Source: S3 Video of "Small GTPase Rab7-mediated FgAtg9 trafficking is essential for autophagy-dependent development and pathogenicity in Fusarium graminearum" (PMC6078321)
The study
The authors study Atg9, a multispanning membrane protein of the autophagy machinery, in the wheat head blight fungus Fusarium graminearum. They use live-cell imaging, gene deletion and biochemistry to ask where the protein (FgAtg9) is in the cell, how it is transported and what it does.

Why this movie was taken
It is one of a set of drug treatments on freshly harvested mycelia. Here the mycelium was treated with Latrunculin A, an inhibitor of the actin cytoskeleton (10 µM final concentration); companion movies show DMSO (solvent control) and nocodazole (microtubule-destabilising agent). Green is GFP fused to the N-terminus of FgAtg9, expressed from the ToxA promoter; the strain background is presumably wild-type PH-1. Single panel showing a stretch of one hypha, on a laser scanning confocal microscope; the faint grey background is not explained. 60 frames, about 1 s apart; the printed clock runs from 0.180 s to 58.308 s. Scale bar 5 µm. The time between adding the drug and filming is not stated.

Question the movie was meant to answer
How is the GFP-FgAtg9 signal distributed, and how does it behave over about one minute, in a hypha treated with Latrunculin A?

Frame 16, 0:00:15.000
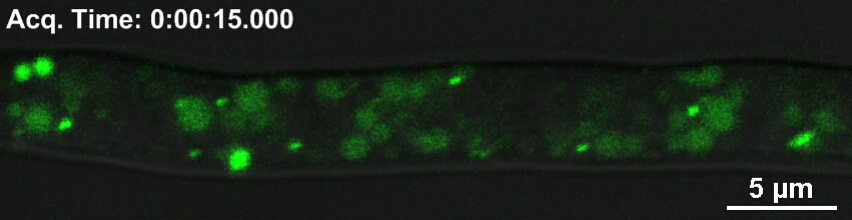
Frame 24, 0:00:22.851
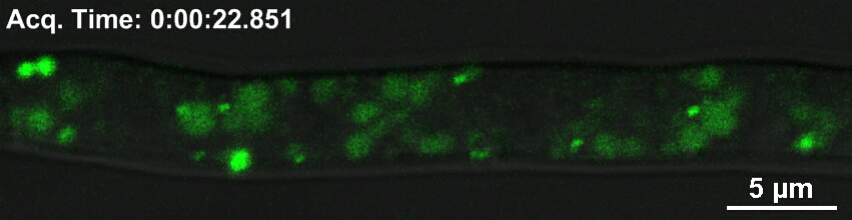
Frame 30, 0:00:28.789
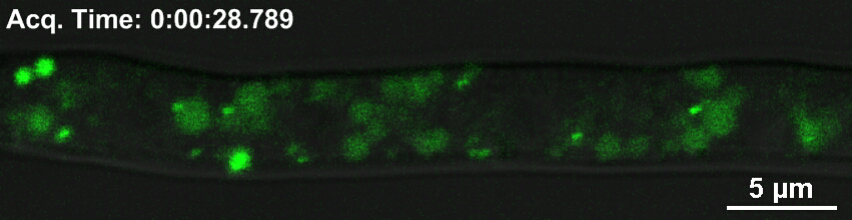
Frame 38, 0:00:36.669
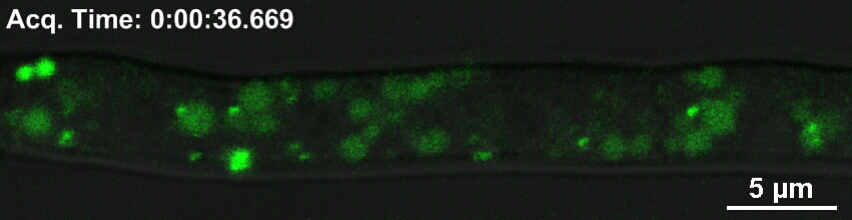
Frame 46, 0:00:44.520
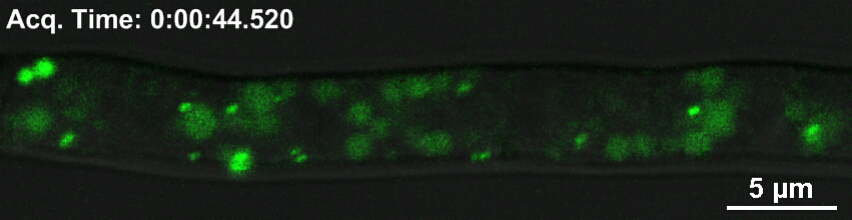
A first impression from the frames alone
One FgAtg9 compartment alternates between a bright short rod and a dim, broad disc, with a hint of a ring, as a flat or fenestrated cisterna turning in place would. The notes read this blurring as a small carrier leaving focus. The shapes allow another reading. When sharp, the structure is repeatedly a rod lying obliquely (frames 17, 31, 44, 48-54). When dim, it is a rounder patch with a fairly definite limit (frames 21, 34, 39), and in frame 22 it looks like a small ring with a darker centre. A thin disc seen edge-on would be bright and rod-like, and dim and broad seen face-on. Golgi equivalents in filamentous fungi are typically unstacked, often fenestrated cisternae, and forming autophagosome membranes are cup-shaped, so either could look like this. It would mean that some puncta are small membrane sheets rather than single vesicles. The ring is near the resolution limit and could be noise or defocus.

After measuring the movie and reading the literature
Flickering Atg9 dot is probably focus blur
One green spot that seemed to flip between a rod and a disc is probably a small object drifting in and out of focus, in movies where nearly all small spots are stretched in one shared direction.

There is no z-stack and no bead image, so whether this compartment leaves the focal plane cannot be tested directly. What follows concerns one compartment in one movie.

The flicker is real. A single FgAtg9 punctum switches repeatedly between a bright narrow spot, about 0.41-0.57 x 0.26-0.33 µm, and a dim patch of about 0.7-0.9 x 0.5-0.8 µm. The ring in frame 22 is not confirmed: it is one low native column pair, and noise on a smooth spot gives comparable dips.

The rod shape is not special to this compartment. With it left out, 155 of 156 elongated bright fits here lie within 30 degrees of one axis. The same holds, around different axes, for 170 of 181 in the DMSO movie, 150 of 158 in nocodazole, 319 of 353 in S1 and 41 of 46 in S6; in S5 it is weak, 11 of 16. These fits repeat the same objects over time. A stretched point-spread function is the likely reason, but that is inferred.

A rigid turning disc fails one firm test. At any tilt its diameter stays as the long axis, yet length shrinks from about 17 to 9-10 px along with width. Simulated discs of 16-18 px never look shorter than 12.4 px. A second test, light loss, is not firm: aperture flux falls 25% in unclipped frames, but fitted-Gaussian flux stays nearly constant.

Leaving focus explains broadening in both axes. Strong dimming with broadening in both axes occurs in 6 of 8 tracks in DMSO and 4 of 12 in nocodazole, so it is not specific to Latrunculin. Against this reading, 0 of 11 other tracks in the present movie are so strongly coupled and only 3 of 11 are significant. The slope of length squared on width squared, 1.31 (1.06-1.59), slightly exceeds the 1 that simple isotropic blur predicts. The dim patch also shifts axis and has an offset skirt. Neighbours do not flicker with it, so jitter of the whole field is not the cause.

I put z motion at about 70%, real reversible loosening of a cluster or soft endosome at about 20%, and a rigid turning sheet at about 4%. The paper describes puncta and plots their paths, and its kymograph shows the brightness change without comment in the passages read. The nearest biology I opened, yeast TGN fragmentation, is one-way and lasts minutes. Verdict: real flicker, probably an ordinary optical cause, low interest.

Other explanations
1. Rigid flat or fenestrated disc of about 0.8 µm turning in place: about 4%. FOR: peak and width covary, axis shifts, fitted flux nearly constant. AGAINST: a tilted disc keeps its diameter as the long axis, yet length shrinks from about 17 to 9-10 px in this 1 compartment; simulated 16-18 px discs stay at least 12.4 px long at every tilt. The sharp PSF in the simulation was taken from this spot, but any sharper PSF leaves the disc diameter unchanged. Predicted light gain face-on (63 vs 52-54) is contradicted by aperture flux but only weakly by fitted flux. A sheet too small to resolve that also leaves focus is not excluded.
2. Real reversible loosening of a vesicle cluster or soft endosome: about 20%. FOR: near-constant fitted flux, growth in both axes, skirt, 0 of 11 neighbours equally coupled. AGAINST: reversals within 1 s (e.g. frames 5-6, 47-48); aperture flux falls; similar coupling in the DMSO control.
3. Rod tipping end-on: about 2%. AGAINST: dim state is broad in both axes (17.3 x 13.9 px).
4. Whole-field focus jitter as sole cause: about 1%. AGAINST: 0 of 8 tracks follow frame to frame.
5. Motion blur: about 3%; not tested separately.

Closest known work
PMC6078321 (opened): same movie, puncta and slowed movement; no shape change described.
PMC6703704 (opened): yeast TGN; late-TGN coat signals become fenestrated, then fragment into tubules or dots. Related organelle, but one-way maturation with compartment lifetimes of minutes in 4D imaging, not reversible flicker in one plane.
PMC3818239 (opened): confocal performance checks; my keywords had no match, so it supports nothing here.
PMC4991497 (abstract only): mammalian Atg9 membranes tubulate and divide.
Left as new: nothing biological; only the caution that spot shape in these movies is not organelle shape.

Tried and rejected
Splices and drift: none. Field-wide focus change: not synchronous. Ring: noise level, absent from averaged dim frames. Rigid disc: simulated and rejected on length. Flux before frame 25 not used, because a neighbouring body contaminates the aperture. My earlier firm claim of light loss is withdrawn as method-dependent. Scanner rotation from transmitted-light shading: not done.

